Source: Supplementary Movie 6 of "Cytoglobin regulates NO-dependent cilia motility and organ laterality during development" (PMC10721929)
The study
The authors mutate the zebrafish globin gene cygb2 by CRISPR/Cas9, alter nitric oxide (NO) levels with drugs, and examine cilia, fluid flow and left-right organ placement in embryos.

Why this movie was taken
It is one of a set filming fluid movement in the Kupffer's vesicle, the ciliated left-right organizer of fish. This embryo is a cygb2 801a mutant (4 bp frameshift deletion) treated with the NO donor DETA/NO (250 µM); the other movies show wild type, untreated mutant, and wild type given an NO scavenger. FITC-labelled 0.5 µm beads, injected into the vesicle at about 8-10 somites, appear as bright spots. Coloured dots and lines are the overlay from manual tracking in ImageJ, apparently one colour per bead. Single panel, live spinning-disc confocal, 25X water objective, recorded at 100 frames/s; the time between the 13 frames of this file is not stated. Scale bar 10 µm; its label reads mirror-reversed, so the image appears flipped and the true direction of rotation is uncertain.

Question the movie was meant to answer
How do the beads move in the vesicle of a mutant given an NO donor, in what direction, how far, and do they all behave alike?

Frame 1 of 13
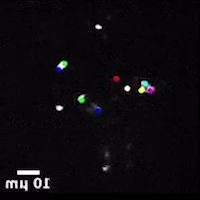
The fluid-filled lumen of Kupffer's vesicle is being probed with 0.5 µm beads small enough to be carried by its flow. The lumen is lined by epithelial cells, most bearing a single motile cilium; only the beads are labelled, so the cells and cilia are invisible here. In wild-type zebrafish, tilted, rotating cilia, denser anteriorly and dorsally, together drive a circulation that is counterclockwise in dorsal view. Stronger leftward flow across the anterior side is thought to be sensed by lining cells through Pkd2 and calcium, lowering dand5 on the left and freeing Nodal signalling there.

This mutant lacks normal Cygb2, a heme globin that can react with NO and may influence its supply. DETA/NO releases NO slowly, so the test is whether added NO, perhaps acting through cGMP signalling to the cilia, can support directed flow without the globin.

At the start, beads are dispersed over roughly 40 by 60 µm, some alone and three close together at one side, so tracer samples several regions of the lumen. Fainter beads probably lie outside the focal plane. Tracking has only begun, with markers but no trails, so one frame cannot distinguish circulation from Brownian jitter or beads stuck to the wall.

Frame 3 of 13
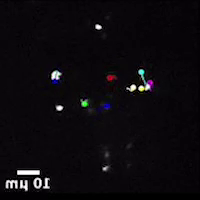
The vesicle fluid is circulating: beads on opposite sides of the lumen move in opposite directions, and those between turn in the same sense. The bright spot on one flank, which looks more like one bead smeared by its motion than a close pair, travels about 5-6 µm. A bead in the trio on the opposite flank goes about as far the other way, and beads between them move sideways, completing a loop that is counterclockwise as displayed. Its true handedness remains uncertain because of the flip, but the wild-type movie of this set, mirrored in the same way, turns in the same displayed sense. Independent Brownian jitter would not produce this shared pattern, so motile cilia are probably driving the flow in this NO-treated mutant, although this embryo alone cannot show that NO restored it.

Transport is uneven. Beads nearer the centre shift about 2-4 µm, the least close to the middle, as expected around a vortex core, but one of the trio moves only about 1 µm, perhaps slowed near the wall. Several other beads stay put, so they are probably stuck to the epithelium or outside the lumen; the full bead spread noted earlier therefore need not all sample lumen flow.

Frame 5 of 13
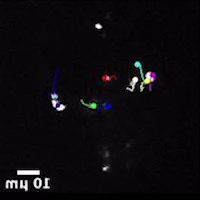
The vesicle fluid keeps circulating, again counterclockwise as displayed, but it carries beads very unevenly around the loop. The leading edge of the fast bead covers about 14 µm, more than twice its earlier distance, then begins to curve inward around the end of its flank. It is drawn out into a streak of 7-9 µm, against about 2.5 µm for a fixed bead; because each streak starts where the last one ended, it is probably one bead caught at several moments rather than several beads pulled apart. Beads on the opposite flank advance only about 3-5 µm, and the foremost turns inward as it slows. Denser or better-tilted cilia near the fast flank could cause this, but so could different bead heights or distances from the wall.

The slow bead near the wall now need not be hindered: all the tracked beads on its flank move 3-5 µm, including one that first holds still, so individual tracers move intermittently, with Brownian motion probably adding to the flow. Between the flanks, one bead drifts 4 µm and its neighbour barely moves. The previously fixed beads remain fixed, and the fast bead's path runs across one of them.

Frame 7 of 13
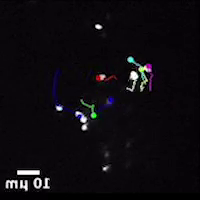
The vesicle fluid still circulates counterclockwise as displayed, and more of the loop is now traced. The fast bead rounds the end of its flank and enters the near side of the lumen, while on the opposite side the foremost bead turns across the other way and two followers rise about 4-6 µm.

The fast stream holds its speed through the bend: the bead's leading edge again advances about 14 µm, close to 7 µm per frame. In frame 7 it appears as three nearly evenly spaced spots, the first lying where the previous streak ended, so these are probably successive positions of one bead. The spot left behind is the bead that was already fixed there at the start, and the moving bead has passed it without an obvious stop, perhaps at a different height. Beads on the opposite flank move at only about a third of this speed or less, which suggests strong drive near the fast bead's path, perhaps from uneven ciliary density or tilt, though its height or distance from the wall could also explain it.

Nearer the centre, beads move only 2-3 µm, again as expected for a vortex core. One bead near the crossing stream turns sharply outward for about 4 µm instead of following the loop; Brownian motion or local eddies near cilia could deflect it. Directed flow is therefore shared, but its paths are not uniform.

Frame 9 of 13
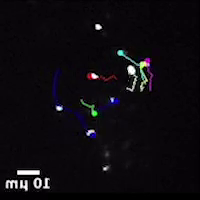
The vesicle fluid keeps circulating in the same displayed direction. The crossing stream at the far side continues: the foremost bead moves about 5 µm in two similar steps, and the bead inside it shifts nearly 4 µm the same way. The followers rise 2-4 µm, the outer two more slowly than before, and the inner one begins to bend inward. Average transport on this side barely changes, so cilia probably sustain it fairly steadily while individual beads speed up and slow.

The fast bead now slows sharply. Its leading edge advances about 5 µm, against 14 µm over the two preceding frames, with the second step only about 2 µm. Its streak shortens from about 8 to under 4 µm, close to the size of a fixed bead under its marker, so the compact spot fits one slowed bead better than a cluster. Having left the flank, it has probably entered slower fluid, either nearer the wall, at another height, or where the cilia drive less strongly; weaker beating on the flank itself is not shown, because no moving tracer remains there.

The bead that turned outward goes no further and shifts back about 1 µm, which favours Brownian motion or weak local flow over a lasting side current.

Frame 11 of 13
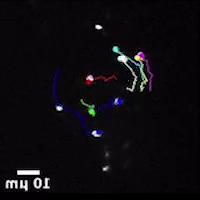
The vesicle fluid keeps circulating in the same displayed sense, and the flow now appears to turn around a small core. The innermost bead, which had been crossing the far side, barely moves and then turns about 2-2.5 µm down toward the near side. A vortex would carry it that way, although Brownian motion is large enough to contribute to one such step.

The three followers all turn into the crossing stream. The inner one covers about 5-6 µm and the two behind it about 4 µm each, while the leader slows to about 3 µm. Ciliary drive probably persists along this path, with individual beads speeding up and slowing as they change layer or height.

On the near side, the formerly fast bead and the tracked bead ahead of it move only 2-3 µm. The first has therefore stayed in slow fluid since rounding the bend. This does not show that its original flank has weakened, because no tracked bead samples that flank now. The outward-turned bead drifts back about 1-1.5 µm more, further weakening the idea of a side current, and the trapped beads stay fixed.

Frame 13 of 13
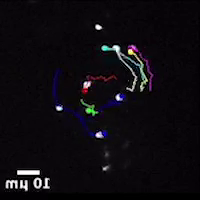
The vesicle fluid is still circulating in the same displayed sense, and the drive is now most evident across the far side. The leader there advances about 5 µm in two equal steps, the follower behind it about 5.5 µm onto nearly the same path, and the outer pair 4-5 µm side by side. Such coordinated movement fits sustained ciliary beating nearby.

The innermost bead continues around the core for another 4 µm, toward the near side. Brownian motion alone is now a poorer explanation for its turn, and circulation around the core a better one. The bead that had turned outward instead goes about 2-2.5 µm with the stream, then 3-4 µm back, so it is probably jittering in weak flow.

On the near side, the formerly fast bead moves only about 2 µm, as does the bead ahead, which is turning into the return flank. The far-side beads now outpace it mainly because it slowed after leaving its flank, not because they sped up much; whether flow on that flank changed cannot be told without a tracer there. Flow in this NO-treated mutant is directional but uneven. No tracked bead completes a circuit, and one treated embryo cannot by itself show what NO contributed.

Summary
Motile cilia on the cells lining Kupffer's vesicle normally push its fluid in a loop, giving the embryo a left-right cue. In this NO-treated cygb2 mutant, frame 1 gives only starting positions. By frame 3, beads on opposite flanks move in opposite directions, forming one vortex that is counterclockwise as displayed. Shared rotation points to ciliary drive rather than Brownian motion alone.

The fastest bead covers about 7 µm per frame from frame 4 to 7, appearing as a streak or row of spots that is probably one bead caught several times per frame. It slows steadily from frame 8, after rounding the end of its flank, to about 1 µm per frame. Beads on the opposite flank and far side keep a moderate pace throughout, averaging 3-5 µm per two frames. The innermost bead turns around the core in frames 11-13. Cilia, NO and left-right signalling were not imaged.

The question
Mostly answered for this embryo. Most tracked beads share one rotational direction (frames 3-13), counterclockwise as displayed. The wild-type movie, mirrored in the same way, turns in the same displayed sense, so direction is probably normal if both embryos lie alike. From frame 1 to 13, the farthest-travelling bead ends about 34 µm from its start, the opposite-flank beads 17-24 µm, two inner beads 12-15 µm, and the bead that jitters from frame 7 only about 6 µm. They therefore do not behave alike: outer beads travel farther, individual speeds vary, and a few bright beads stay fixed. No bead completes a circuit, and real speeds are unavailable without the frame interval.

In the other movies, tracked wild-type beads circle, one making about a full turn within 10 s, whereas tracked beads of the untreated mutant mostly jitter near their starting points over 10 s. Wild type given the NO scavenger is intermediate, with two beads sweeping long paths while others barely move. The treated mutant thus resembles wild type more than the untreated mutant, as expected if NO restores flow, but one embryo per condition and an unknown interval here leave rescue unproven.

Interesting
The innermost bead sweeps roughly 100-160° around the estimated core and the fast outer bead about 105-130°, but far-side beads only about 45-90° over frames 1-13. The fluid therefore does not turn as a rigid body, nor does rotation simply fall with distance from the core; one side was driven harder, or its bead lay at a better height. Confidence is moderate, because the centre is estimated and height is unknown; three-dimensional tracking would test it.

Two beads starting about 8 µm apart converge onto nearly the same path by frame 13. Flow may be focused by locally dense or well-tilted cilia, or fluid may be moving vertically. Confidence is low to moderate; map velocity in several planes, then image the cilia in the same embryo.

The fast bead crosses the position of a bead fixed from frame 1 to 13, to within about a micrometre, without an obvious stop. The two may lie at different heights, with the fixed one stuck to the epithelium or a cilium, or just outside the lumen. Confidence that it is immobile is high, but its attachment is a guess; membrane and cilia labels with depth stacks would locate it.

